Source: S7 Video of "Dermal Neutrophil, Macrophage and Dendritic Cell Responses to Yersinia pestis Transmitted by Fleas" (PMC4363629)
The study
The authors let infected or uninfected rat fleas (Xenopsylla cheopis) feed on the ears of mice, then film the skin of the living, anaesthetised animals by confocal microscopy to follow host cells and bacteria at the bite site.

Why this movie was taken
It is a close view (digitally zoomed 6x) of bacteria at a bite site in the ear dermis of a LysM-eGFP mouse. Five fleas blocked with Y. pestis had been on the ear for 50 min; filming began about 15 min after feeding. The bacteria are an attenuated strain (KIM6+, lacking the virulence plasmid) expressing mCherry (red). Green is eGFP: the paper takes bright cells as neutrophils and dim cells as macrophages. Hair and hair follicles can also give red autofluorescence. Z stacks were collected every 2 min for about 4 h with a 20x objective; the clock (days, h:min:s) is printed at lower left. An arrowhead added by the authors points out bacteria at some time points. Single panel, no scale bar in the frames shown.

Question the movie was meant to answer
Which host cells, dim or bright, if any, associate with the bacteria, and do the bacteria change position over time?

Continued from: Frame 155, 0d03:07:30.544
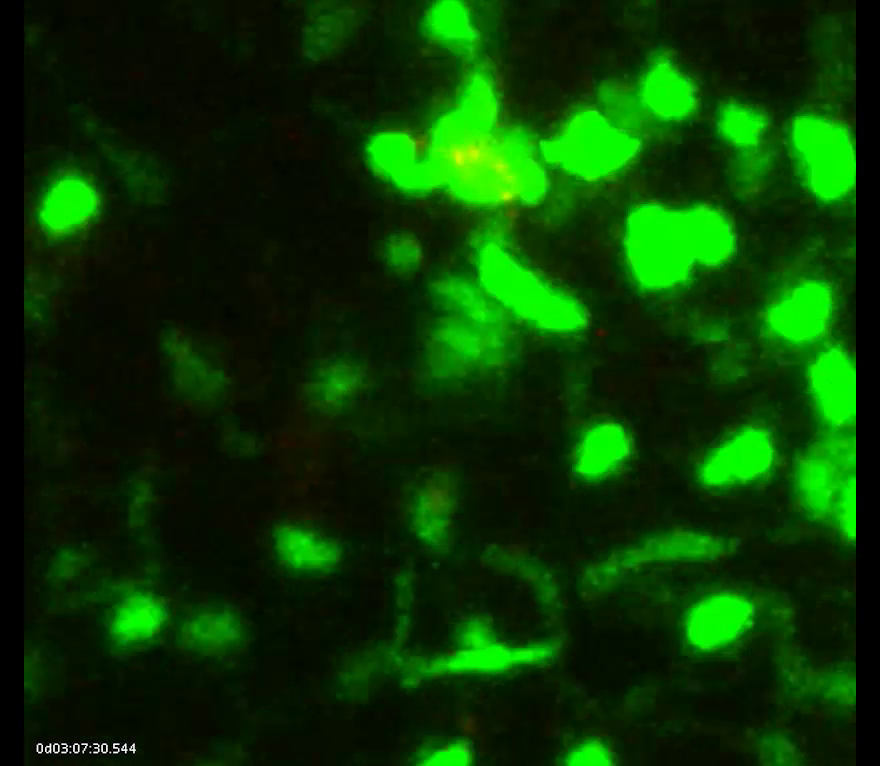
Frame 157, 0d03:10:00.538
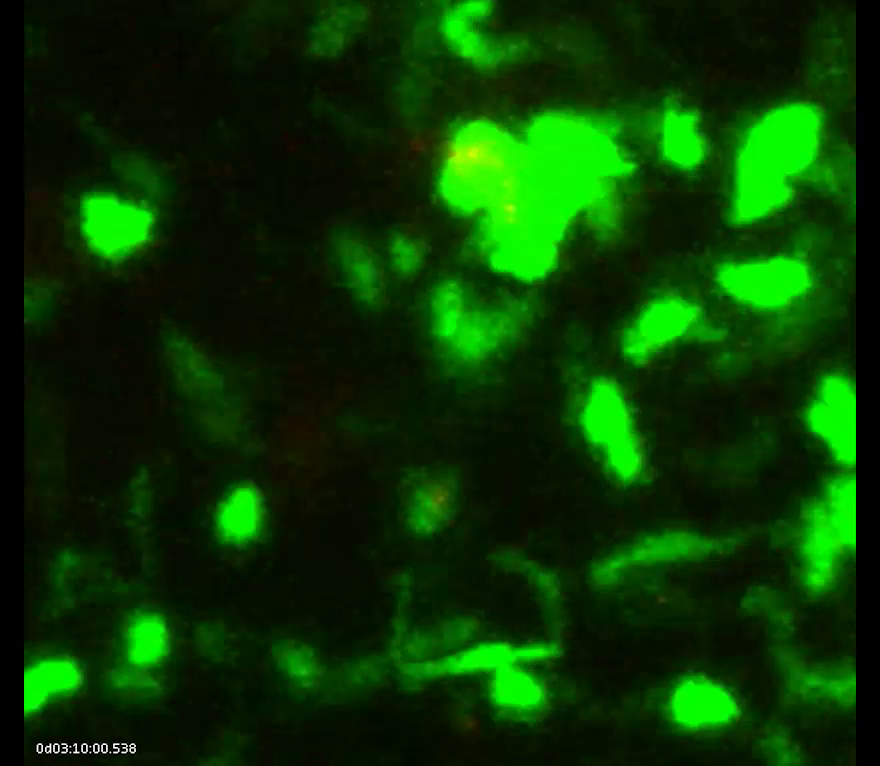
Neutrophils have re-formed a large, nearly continuous mass at the deposit, now skewed toward the side from which most recruits came. The bright cell on the opposite side has gone and the extension has withdrawn. The elongated cell and the two-lobed pair are no longer where they were, so some may have joined the mass, but 2.5 min is too long to trace individuals. Repeated dispersal and regathering at one site suggests a lasting local source of attractant. The bacteria need not be that source: in the study's companion movie of bites where no bacteria were transmitted, neutrophils also form a compact, persistent swarm, so bite damage and signals from the swarming cells themselves could suffice.

The mCherry foci keep their place. The strongest overlap one rounded lobe and weaker ones lie along its border with the mass, while a faint focus is exposed where the departed cell had been. That cell evidently did not clear it, and uptake elsewhere remains unproven.

The carrier rounds up again and its mCherry is clearer, so the faintness at 3:07 was probably a depth change rather than loss or digestion. Bodies beside the branched structure's base change while its thin arms stay fixed, still consistent with a vessel-like path.

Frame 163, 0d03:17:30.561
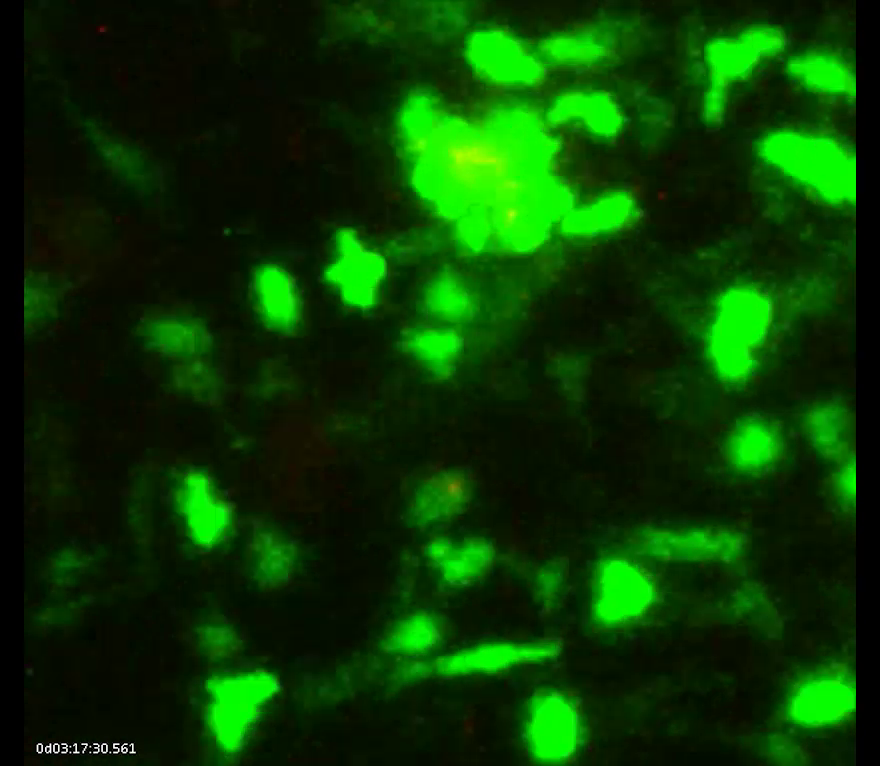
Neutrophils again shrink and then rebuild the swarm, this time centred on the bacteria. The skewed mass contracts by 3:12 as smaller bright cells separate beneath it, while others line up in a chain pointing toward the deposit. By 3:15 the chain has broken up and separate cells surround the core; by 3:17 a broad, lobed mass covers the foci, with curved and elongated cells abutting it. Some were probably drawn in by renewed attractant release, though individuals cannot be traced.

The two main mCherry foci keep their spacing and place, and a lobe now covers the faint focus left exposed at 3:10. Most of the deposit therefore lies within the neutrophil mass, but stationary macrophages inside it could still hold the bacteria.

The carrier barely moves and keeps its focus near its edge, despite a brighter cell settling alongside.

The branched structure's base persists, but its right arm has given way to separate bodies, weakening my case for a fixed vessel-like path there.

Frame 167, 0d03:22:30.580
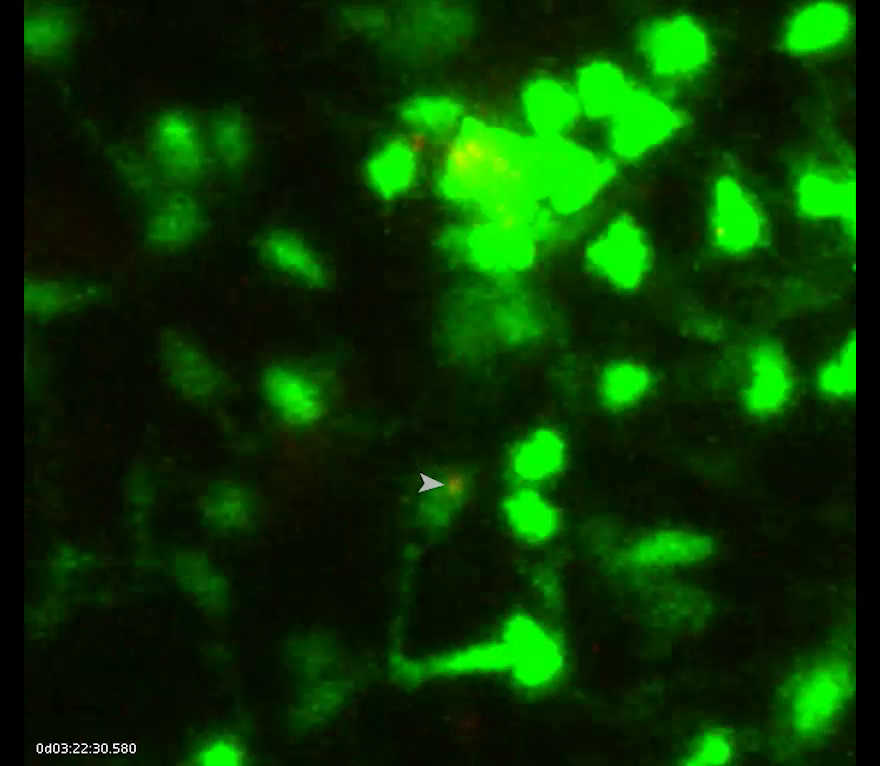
Neutrophils at the deposit change from one broad swarm into a looser, partly separate crowd. The mass stretches by 3:20, with one lobe reaching toward the side where most recruits gather and a tail on the opposite flank. By 3:22 a shrunken core adjoins a chain of rounded cells. The main mCherry foci stay within the core, but one focus is exposed between it and a separate bright cell, so coverage is again incomplete.

Away from the deposit, a bright cell at 3:22 carries a small mCherry spot at its edge. This could be a neutrophil that has acquired a bacterium, but I cannot trace its source, and chance overlap is possible. A similar spot over a distant dim cell at 3:20 is gone by 3:22.

The carrier's focus, at the arrowhead, holds its place although the cell dims and neutrophils pass close by, so again no handover is evident.

The branched structure's thin arms show again while a bright body appears at its base, so my doubt at 3:17 about a fixed path was too strong.

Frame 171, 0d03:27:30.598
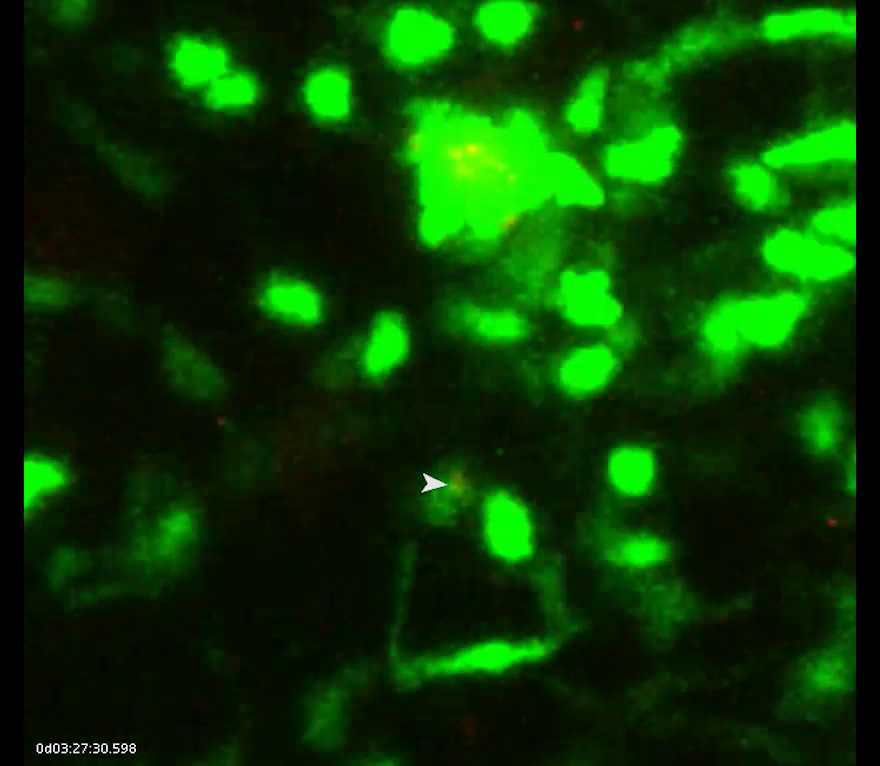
Neutrophils tighten the swarm around the bacteria again, drawing the loose crowd of 3:22 into one compact mass. By 3:25 the core has joined a lobe beside the focus that was exposed; by 3:27 a blocky mass covers most of the deposit, with that focus at its edge and another at its lower margin. The mCherry foci have kept their spacing through this reshaping, so neutrophils are still rearranging around bacteria that something holds in place. Uptake is possible but not shown.

The spot-bearing bright cell of 3:22 cannot be recognised afterwards, so my suggestion that it had acquired a bacterium gains no support.

A line of neutrophils between the deposit and branched structure at 3:25 disperses by 3:27. One bright cell then sits close to the dim carrier, whose faint focus stays put.

The bright body at the branched structure's base leaves, while the base and thin arms persist, again favouring mobile cells passing a fixed structure, perhaps a capillary.

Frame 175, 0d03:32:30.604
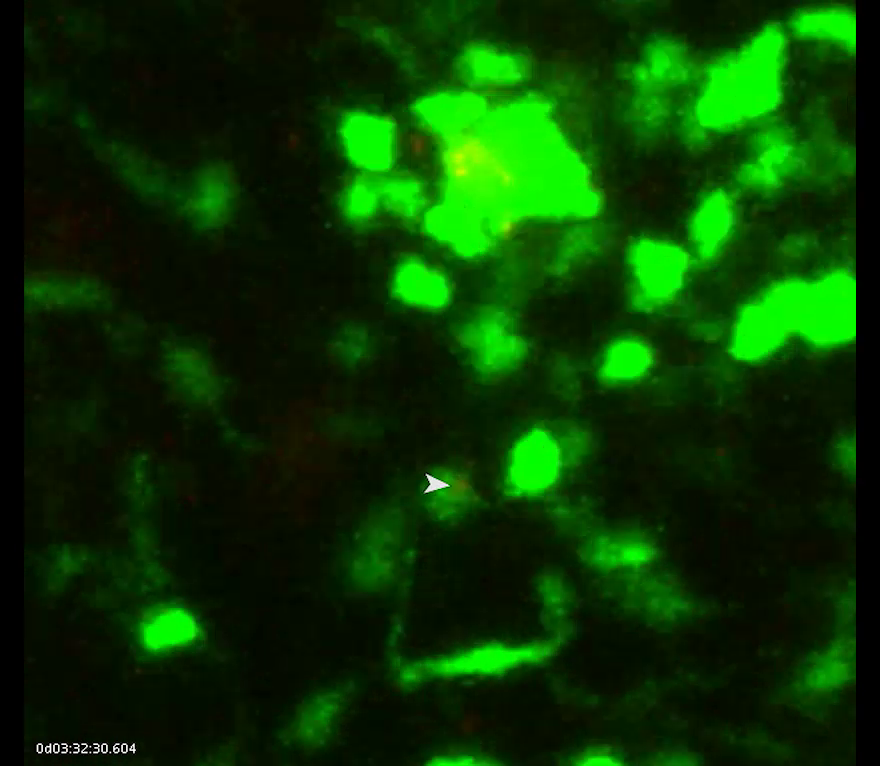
A neutrophil again overlaps the dim carrier but does not visibly take its cargo. The bright cell beside the carrier at 3:27 (or a replacement) curves around the mCherry focus at 3:30, much as a neutrophil probing a target would and much like the visit at 2:42. By 3:32 a compact bright cell stands to one side, while the dim cell and its faint focus remain in place. A second such visit with the same outcome fits bacteria held inside the macrophage-like cell and shielded from neutrophils, although the cells could have passed at different depths.

At the deposit, neutrophils keep remodelling the swarm around bacteria that hold their spacing. The blocky mass becomes lobed at 3:30, leaving a focus exposed at its lower margin, then consolidates again by 3:32 around most of the foci. A weak focus on the opposite flank now lies exposed between the mass and separate bright cells, so coverage is still shifting and no clearance is evident.

The branched structure's base and thin arms persist as neighbouring cells change.

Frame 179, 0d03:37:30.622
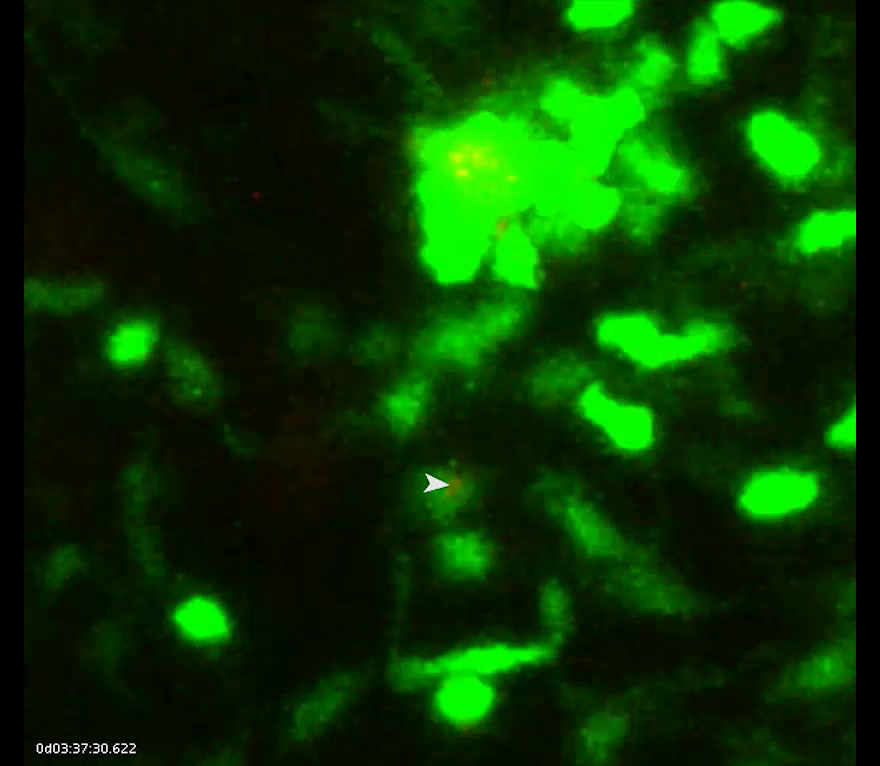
Neutrophils keep feeding and remodelling the swarm while its bacteria stay in place. The mass rounds up by 3:35, with a bright cell abutting its recruit-facing side, then spreads that way in overlapping lobes by 3:37. The weak focus exposed on the opposite flank is overlapped by a bright cell at 3:35 and lies at the edge of the mass by 3:37, so neutrophils have probably now contacted it. The lower focus meanwhile sits in a cleft between lobes. Contact is thus still being redistributed, and uptake remains unproven.

The neutrophil beside the carrier leaves by 3:35 without taking the mCherry focus. The focus stays put with dim eGFP still around it, so the macrophage-like cell keeps its cargo. A brighter, compact body appears beside it at 3:35 and just beyond it, toward the branched structure, at 3:37; because the carrier's own eGFP persists around the focus, this is most likely another cell passing.

A rounded neutrophil settles against the branched structure's base, which persists.

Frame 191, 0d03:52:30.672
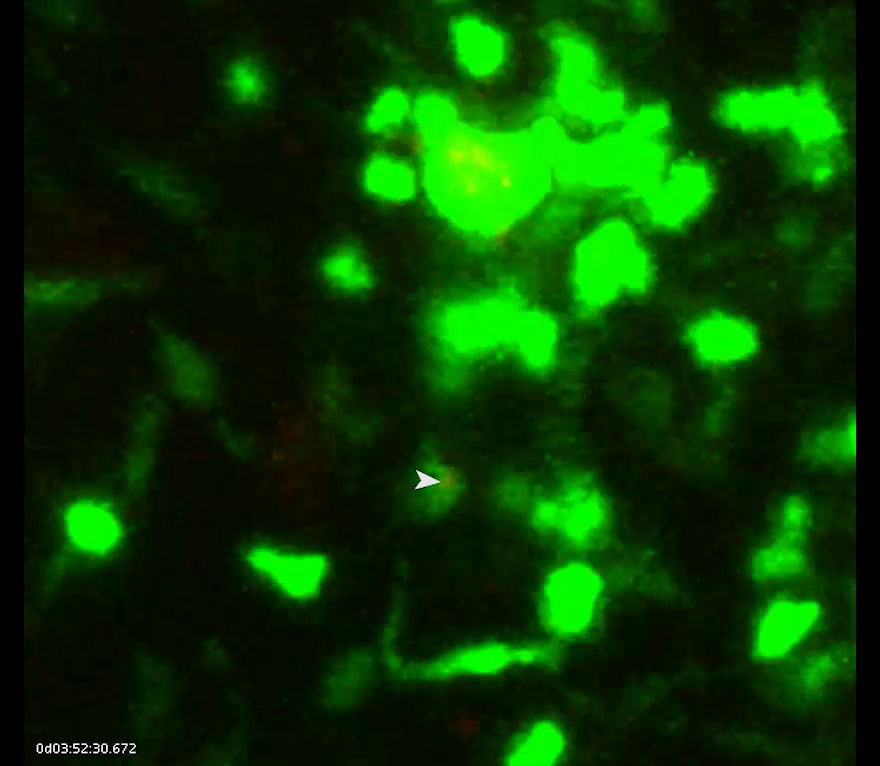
Neutrophils keep a core on the deposit while its outer layer turns over. The mass draws in around the foci by 3:40, spreads into lobes by 3:45, and ends as a compact rounded core joined to lobes on the recruit-facing side, with separate bright cells abutting the opposite flank. The main foci keep their spacing within the core, but the lower focus is repeatedly uncovered and a flank focus is exposed at 3:52. The deposit's total mCherry is about what it was before the swarm formed, so there is no evident clearance, while attractant production probably continues locally.

The macrophage-like carrier remains: dim eGFP still surrounds its nearly stationary mCherry focus, while the compact body beyond it moves off by 3:45, as a passing cell would. Neutrophils pass nearby without visible handover.

At the branched structure, a bright body overlies the base at 3:40, reaches its end by 3:42 and lies just beyond by 3:45. If it is one neutrophil, this is the clearest crawl along the fixed path so far.

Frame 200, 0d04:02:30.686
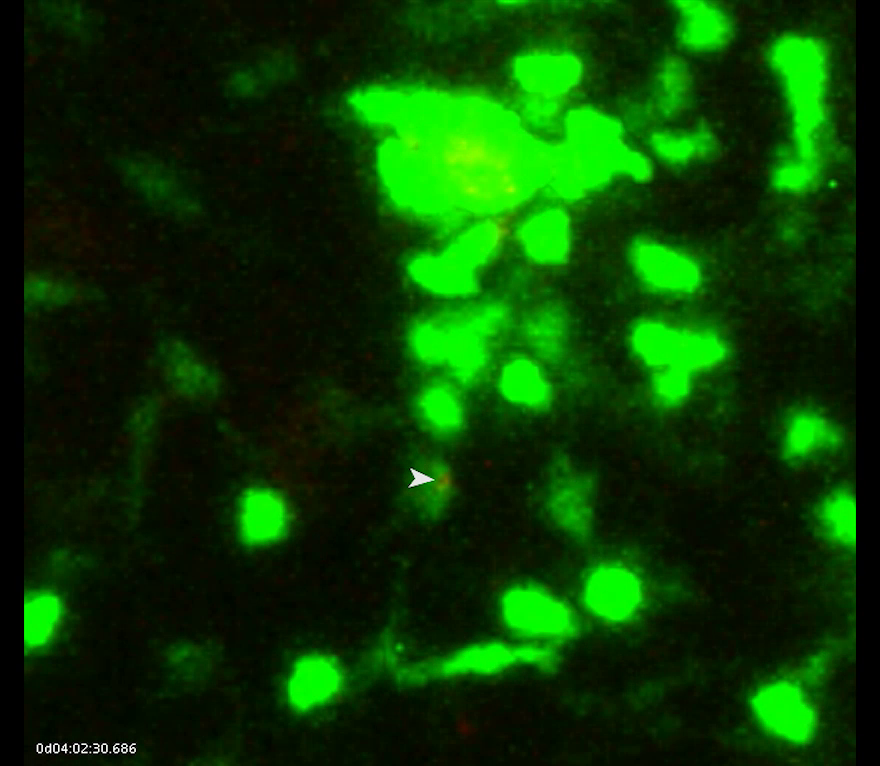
Neutrophils now extend from the swarm to the carrier, yet its bacteria still stay with the dim macrophage-like cell. A bright cell stands beside the carrier at 3:57, and by 4:00 a chain runs from near the deposit, its last cell overlapping the carrier. By 4:02 the chain has loosened and the nearest bright cell lies just apart, while the mCherry focus keeps its place in dim eGFP. Either a depth difference or intracellular shelter could explain the lack of handover.

At the deposit, the mass draws into a wedge at 3:55, then spreads over the exposed flank focus by 4:02. The lower focus is covered, then exposed again between separate bright cells. The main foci keep their approximate spacing, so about four hours of observation end without evident clearance. Dim cells associate early and one probably carries bacteria away; neutrophils dominate later, although uptake by them remains unproven.

The branched structure's base persists as bright cells change around it.

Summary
A blocked flea regurgitates *Y. pestis* into dermis already patrolled by macrophages, and neutrophils arrive later, probably following damage and bacterial signals. At 0:00, mCherry bacteria formed a loose cluster beside and over dim eGFP cells, with bright cells standing apart. From about 0:42-0:47, an mCherry focus shifted with one dim cell, which had separated from the deposit by 1:12–1:32. The cell paused from about 1:50 to 2:10, resumed by 2:15, and settled near the branched structure, roughly seven neutrophil widths from its start, keeping a focus until 4:02.

Neutrophils gathered nearby from about 0:15 but left the main deposit alone until one overlapped its edge at 2:22. It, or a replacement, backed off, returned by 2:32–2:35, overlapped the foci at 2:42 and left by 2:45. Three ringed the deposit at 2:47, and others curved over it from 2:50. For the remaining 70 min the swarm repeatedly loosened (3:05) and compacted (3:27, 4:02). Recruitment was still high at the end, with bright cells filling about 10% of the field against under 1% at the start. The main foci stayed in place with nearly unchanged total mCherry, so the cells rearranged around bacteria that something was holding.

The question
The movie answers this partly. Both classes associate with bacteria: dim, macrophage-like cells from 0:00, and bright, neutrophil-like cells briefly at 2:22 and 2:32–2:42, then persistently from 2:47–2:50, with mCherry overlapping bright cells at 3:05, 3:27 and 4:02.

Position change is clear for a small fraction: mCherry travels away with a dim cell (0:47–1:50, again from 2:15) and remains with one at 3:27 and 4:02. The main deposit stays nearly fixed. Since *Y. pestis* is non-motile, carriage by the cell best explains the movement. A dim cell that crosses an isolated spot at 0:42–0:47 leaves it behind, so contact does not always mean carriage.

Uptake is not resolved for either class, because stacked depths can mimic overlap and attached bacteria would travel like ingested ones. Cell identity rests on brightness.

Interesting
1. Neutrophils spare the carrier's cargo. One touches its rear at 1:45, one lies over it at 2:42 and one curves around it at 3:30, yet mCherry stays with the dim cell. Intracellular shelter is possible; confidence is low to moderate, since depth could separate them. Test with higher-resolution 3D imaging and a stain that reaches only extracellular bacteria.

2. The swarm starts abruptly after about twenty minutes of single-cell visits (2:22–2:42, then 2:47–2:52), then repeatedly disperses and regathers. Elsewhere, swarms can build around one pioneer neutrophil, with LTB4 helping recruit later arrivals (PMC8298094). Here the sequence is clear but causation is a guess from one event. The bacteria may not be the trigger: the companion movie of bites without transmission shows a similar compact swarm after about 2:30. Test by blocking LTB4 receptors or ablating the first visitor, at matched bites with and without bacteria.

3. A branched bright structure keeps its base while bright cells come and go beside it (2:35, 3:05, 4:02), and one body moves along it at 3:40–3:45. It may be a capillary holding stalled and crawling leukocytes, or a long-lived perivascular macrophage, since dermal macrophages lie along vessels (PMC7660907); confidence is moderate at best. Test with an intravascular dye or CD31 labelling.

